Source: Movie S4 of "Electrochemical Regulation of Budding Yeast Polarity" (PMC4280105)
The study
The authors apply external electric fields to budding yeast (Saccharomyces cerevisiae) in microfluidic channels. They ask whether electrical signals influence where cells polarize, either when budding or when growing mating projections ("shmoos"), and which molecules are involved.

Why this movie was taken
Mating projections are usually induced by adding the pheromone α-factor. Here otherwise wild-type cells overexpress Ste4p, the β subunit of the G protein in the pheromone response, which is used to induce shmooing without external pheromone. This appears to be the no-field condition; the caption mentions no field, and a separate movie shows the same cells in a field. Single panel, greyscale transmitted light (probably phase contrast, as in related figure panels), no fluorescent marker. The printed clock is in hours:minutes and runs from 00:00 to 03:58 over 35 frames, about 7 min apart if evenly spaced. No scale bar is visible in the supplied frames.

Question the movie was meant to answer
When the pheromone pathway is switched on from inside the cell, with no external pheromone, where on the surface does each cell grow, and how does this change over time?

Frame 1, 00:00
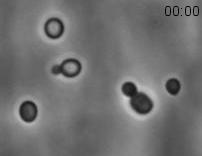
These budding yeast cells are choosing where to focus growth, a choice made by a patch of active Cdc42 at the cortex that directs actin cables and secretion to one site. In vegetative haploids, landmarks left by earlier divisions place that patch through the GTPase Rsr1. During mating, α-factor binds the receptor Ste2, and Gα (Gpa1) releases the Ste4–Ste18 βγ dimer. Free βγ drives the MAPK cascade, which arrests cells in G1, and recruits Far1–Cdc24 to activate Cdc42 where receptors are busiest. Here excess Ste4p should outnumber Gpa1 and signal without pheromone, so the pathway is on but receives no external direction. The test is whether cells still form a single projection, and where.

At time zero the cells still look vegetative, with no pointed projection on any of them. Three are unbudded and round to oval, so probably in G1 and able to respond directly. One mother carries a small bud and another a large one, so both have passed Start; from other work, such cells usually finish division before arresting and shmooing. The pale centres of two cells probably reflect a different focal height rather than a different physiology. How long Ste4p has already been induced cannot be read from this frame.

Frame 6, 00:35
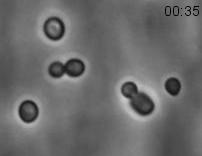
The cell that began with a small bud is still running its division programme: secretion goes to the bud, which widens by about half and roughly doubles in projected area while the mother's outline barely changes. The bud stays round, as expected when growth spreads over its whole surface rather than staying at its tip. From other work, CDK blunts pheromone signalling after Start, partly by phosphorylating Ste5 and triggering Far1 loss, which probably explains why excess Ste4p has not redirected growth here.

The unbudded cells enlarge slightly without budding, consistent with G1 arrest but also with ordinary G1 growth. The top cell becomes more oval, though no projection is distinct. In the large-budded pair, the bud grows little while the mother lengthens slightly at the end opposite the neck. That might be early polarized growth after division, but separation cannot be seen. The small-budded mother's pale centre darkens as its outline holds, supporting a focus effect.

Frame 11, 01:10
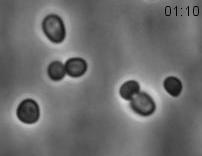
The unbudded cells are starting to break symmetry, in keeping with Ste4p signalling that drives polarity from inside. The top cell lengthens by roughly a quarter while widening much less, and narrows toward its lower end. The small cell at far right tapers to a blunt point at one end. Probably Gβγ–Far1–Cdc24 is concentrating active Cdc42 at these ends, but neither cell has a distinct projection yet. None has budded after 70 minutes, which strengthens the case for G1 arrest without proving it. The lower-left cell instead enlarges broadly, by about a quarter, and its flatter and more curved sides shift over time, possibly because its polarity patch is diffuse or wandering.

In both pairs, growth goes to the daughter while the mother stands still. The small-budded cell's bud gains over a third in area, now less evenly round, and its mother does not enlarge measurably. In the right pair the daughter gains nearly a third, mostly across the pair's axis, and its mother only a few percent. A pale line opens at the right pair's neck between 00:35 and 00:49 and stays, so these cells have probably separated although they remain in contact; a focus change there could contribute. The middle pair shows no such gap, so its division may not be complete.

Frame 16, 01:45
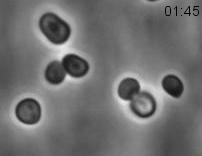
The top cell has polarized, but its growth site does not stay put. It first extends at its narrow lower end. From about 01:31 growth shifts to the adjoining right flank, so the taper fills out into a broad, lopsided shoulder and the cell's long axis swings round. This fits a Cdc42 patch that forms but drifts along the cortex: with excess Gβγ probably spread around the membrane, no external gradient or local receptor activity holds it in one place. Passive turning alone would not explain the new shoulder.

The small far-right cell differs, keeping its blunt point at the same end as it enlarges, so its site seems more stable. The lower-left cell becomes rounder as it grows, arguing against a settled polarity site there.

The mothers now begin to grow. In the middle pair, the mother, static for 70 minutes, gains about a quarter in area, expanding beside the neck and tapering at its far end, although pivoting against its daughter may contribute. Haploid axial landmarks would also favour cortex beside the last division site, so they may help place this first patch. In the right pair the daughter enlarges by about a third and rounds up, while its mother starts later, after about 01:24; the mother's paler, rounder look may reflect tilt or focus. Still no new buds, which further supports G1 arrest.

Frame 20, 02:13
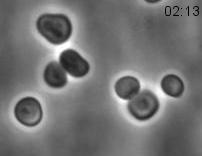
The polarity sites keep moving, so cells become angular instead of making one projection. In the top cell, growth has travelled on from the right flank to the upper right: that corner fills out after about 01:59 and leaves a flat upper side, while the lower end and lower-left flank barely change. The left end also advances, about half as far, through either a weaker second site or slight pivoting. A Cdc42 patch creeping along the cortex fits this stepwise travel better than uniform swelling, which should enlarge all sides. Probably each stretch of membrane gets secretion only briefly, too briefly to build a neck.

In the middle pair, the mother lengthens mainly at the end beside the daughter, while its far end stays put. The daughter extends at its own far side, so their sites are independent. The right pair enlarges broadly; its mother, slow to start, now gains about a third in area and becomes more angular, though focus is changing there.

The far-right cell's point persists to 02:06, then blunts as its flank fills in, so my reading of a more stable site was probably too strong, although focus may contribute. Still no cell has budded, consistent with sustained arrest.

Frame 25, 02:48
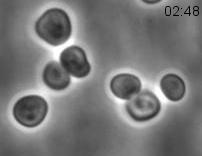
The Ste4p-overexpressing cells keep growing at local but roaming sites, and none has built a narrow mating projection. The top cell's growth moves on around the same side: the upper-right corner bulges first, then from about 02:34 the peak shifts to mid-top while the lower end hardly changes. Its site has now passed from lower end to flank to top, as expected if a Cdc42 patch travels to neighbouring membrane, perhaps because each secretion burst dilutes the polarity proteins there.

In the middle pair, the elongated cell swells at its upper end while its far end stays put, so a notch deepens on its outer flank. The notch is one-sided, so it is probably the boundary between old and new growth rather than a bud neck, although paler focus limits that reading. The lower-left cell, which I called unpolarized, now expands mainly on its right flank, widening by about a quarter and gaining a corner. The right pair's upper cell extends away from its partner, mostly before 02:34. These unrelated directions argue against a shared external cue.

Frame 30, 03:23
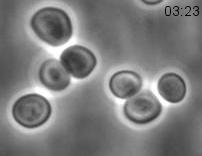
The polarity sites are still travelling, and in the top cell every step so far has gone the same way round. Its peak leaves mid-top at once: the upper-left edge fills between 02:48 and 03:09, then growth passes on to the left flank as a blunt shoulder while the right side barely changes. Since lower end, right flank and top came before, growth has moved stepwise around much of the visible outline. That fits a Cdc42 patch moving into neighbouring membrane, perhaps because recently used cortex is less favourable.

Other cells creep too, without a shared direction. The middle pair's right-hand cell switches growth to its notched outer flank: the notch fills by about 03:02, then the flank bulges outward. This supports the earlier reading that it was not a bud neck. The right pair's upper cell shifts from the side away from its partner, over its top, to the upper flank nearest the far-right cell by 03:16; the far-right cell moves from its lower end to the flank facing that neighbour. Both of these travel the opposite way round from the top cell. The middle pair's left-hand cell restarts on its outer flank, roughly opposite its earlier site, so a patch may also relocate rather than creep. The lower-left cell extends its right flank until about 03:02, then rounds off, so that site was transient.

Most cells gain a fifth to a third in area, and none has budded or made a narrow projection, consistent with continued G1 arrest and growth without a stable site.

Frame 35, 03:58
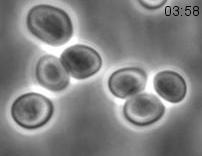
The cells still polarize without settling on a site. The top cell grows at its upper-left shoulder until about 03:37; that edge then stalls and the adjoining top advances, broadening the shoulder. This backtracking weakens my earlier reading of a consistent direction around the cell: its Cdc42 patch more probably wanders. The middle pair's right-hand cell extends away from its partner into a blunt point by 03:37, which then rounds off. The left-hand cell advances along its upper flank until about 03:44, then slows. The lower-left cell's right flank grows again after 03:44, so that earlier site was paused or revisited.

In the right group, the upper cell and its far-right neighbour extend into their shared gap, which shrinks by more than half. The far-right cell's growth peak sweeps on past the flank facing its neighbour to its upper left instead of stopping there. If all are one mating type, this is probably coincidence between two travelling sites rather than pheromone attraction.

After nearly four hours, no cell has begun a new bud or built a narrow projection. Internal Ste4p signalling thus appears sufficient for local growth, but not for holding it in place. That probably needs spatial information from receptors: in other work, cells lacking receptors or Gα showed no detectable guidance of the polarity site [PMC9027094], though this movie cannot test it.

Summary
These cells grow by directing secretion to a cortical patch, normally organized by Cdc42. Excess Ste4p should free enough Gβγ to activate the pheromone MAPK pathway and Far1–Cdc24 without α-factor. At 00:00 three cells are unbudded and two carry buds. In both budded pairs growth goes first to the bud or daughter, and the mothers stay nearly constant in area until about 01:17 and 01:24. The small bud reaches roughly four-fifths of its mother's area by 01:10. No new bud follows in any cell by 03:58, consistent with G1 arrest.

Unbudded cells lose symmetry by about 01:10. In the top cell, growth then moves from the lower end to the right flank (01:31–01:45), the upper right (02:13), mid-top (02:48) and the upper left (03:23), before partly backtracking. The middle pair's right-hand cell, the right pair's upper cell and the far-right cell also shift growth stepwise along their outlines, in the opposite rotational sense. Corners, shoulders and blunt points form and later fill in. All end larger and fairly smooth, as expected if brief local growth at wandering sites averages out. The Cdc42 patch is inferred from shape, since nothing was labelled.

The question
The movie answers it partly. With the pathway probably activated internally, the cells grow at one or a few local sites, in directions that differ between cells. These sites wander, mostly to neighbouring cortex and occasionally by a jump, and no cell builds a narrow shmoo. The top cell shows this best at 01:10, 02:13, 02:48 and 03:58; the middle pair's right-hand cell, notched at 02:48 and filled out by 03:58, supports it. In the companion movie with an electric field, Ste4p-overexpressing cells lengthen by roughly a third to a half over 192 minutes along one axis while most widen little. This suggests the wandering reflects a missing spatial cue rather than an inability to hold an axis, though growth conditions may differ. Changing focus and only seven tracked cells limit the evidence. Without uninduced controls and a polarity marker, the movie cannot show that Ste4p causes the wandering or that receptors normally prevent it.

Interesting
First, the three initially unbudded cells reach about 3.8 to 4.6 times their starting projected area. In other work, wild-type cells in pheromone confine growth to the projection, and that actin polarization lowers mTOR pathway activity; preventing it lets arrested cells grow large, and oversized cells dilute their cytoplasm [PMC6386581]. Unstable polarity here may likewise release growth. I am confident of the enlargement, not of its cause. Volume, dry-mass and TORC1-activity imaging, with uninduced and *bni1Δ* controls, would test this.

Second, growth sites mostly creep but sometimes return, as in the top cell after 03:37 and the lower-left cell after 03:44, or jump, as in the middle pair's left-hand cell around 02:48. The patch may wander randomly, or may pause and restart at cortex that keeps some memory. My confidence is moderate for revisiting and low for memory. Tracking Bem1-GFP or Spa2-GFP, with and without *RSR1*, would separate these.

Third, the right group's upper cell and far-right neighbour more than halve their shared gap after 03:23. This could be coincidence, a local chemical cue or mechanical constraint. I favour coincidence, because both sites were already travelling and the far-right cell's site sweeps past the facing flank. Measuring growth angles in many isolated and crowded cells, with and without Ste2, would test it.

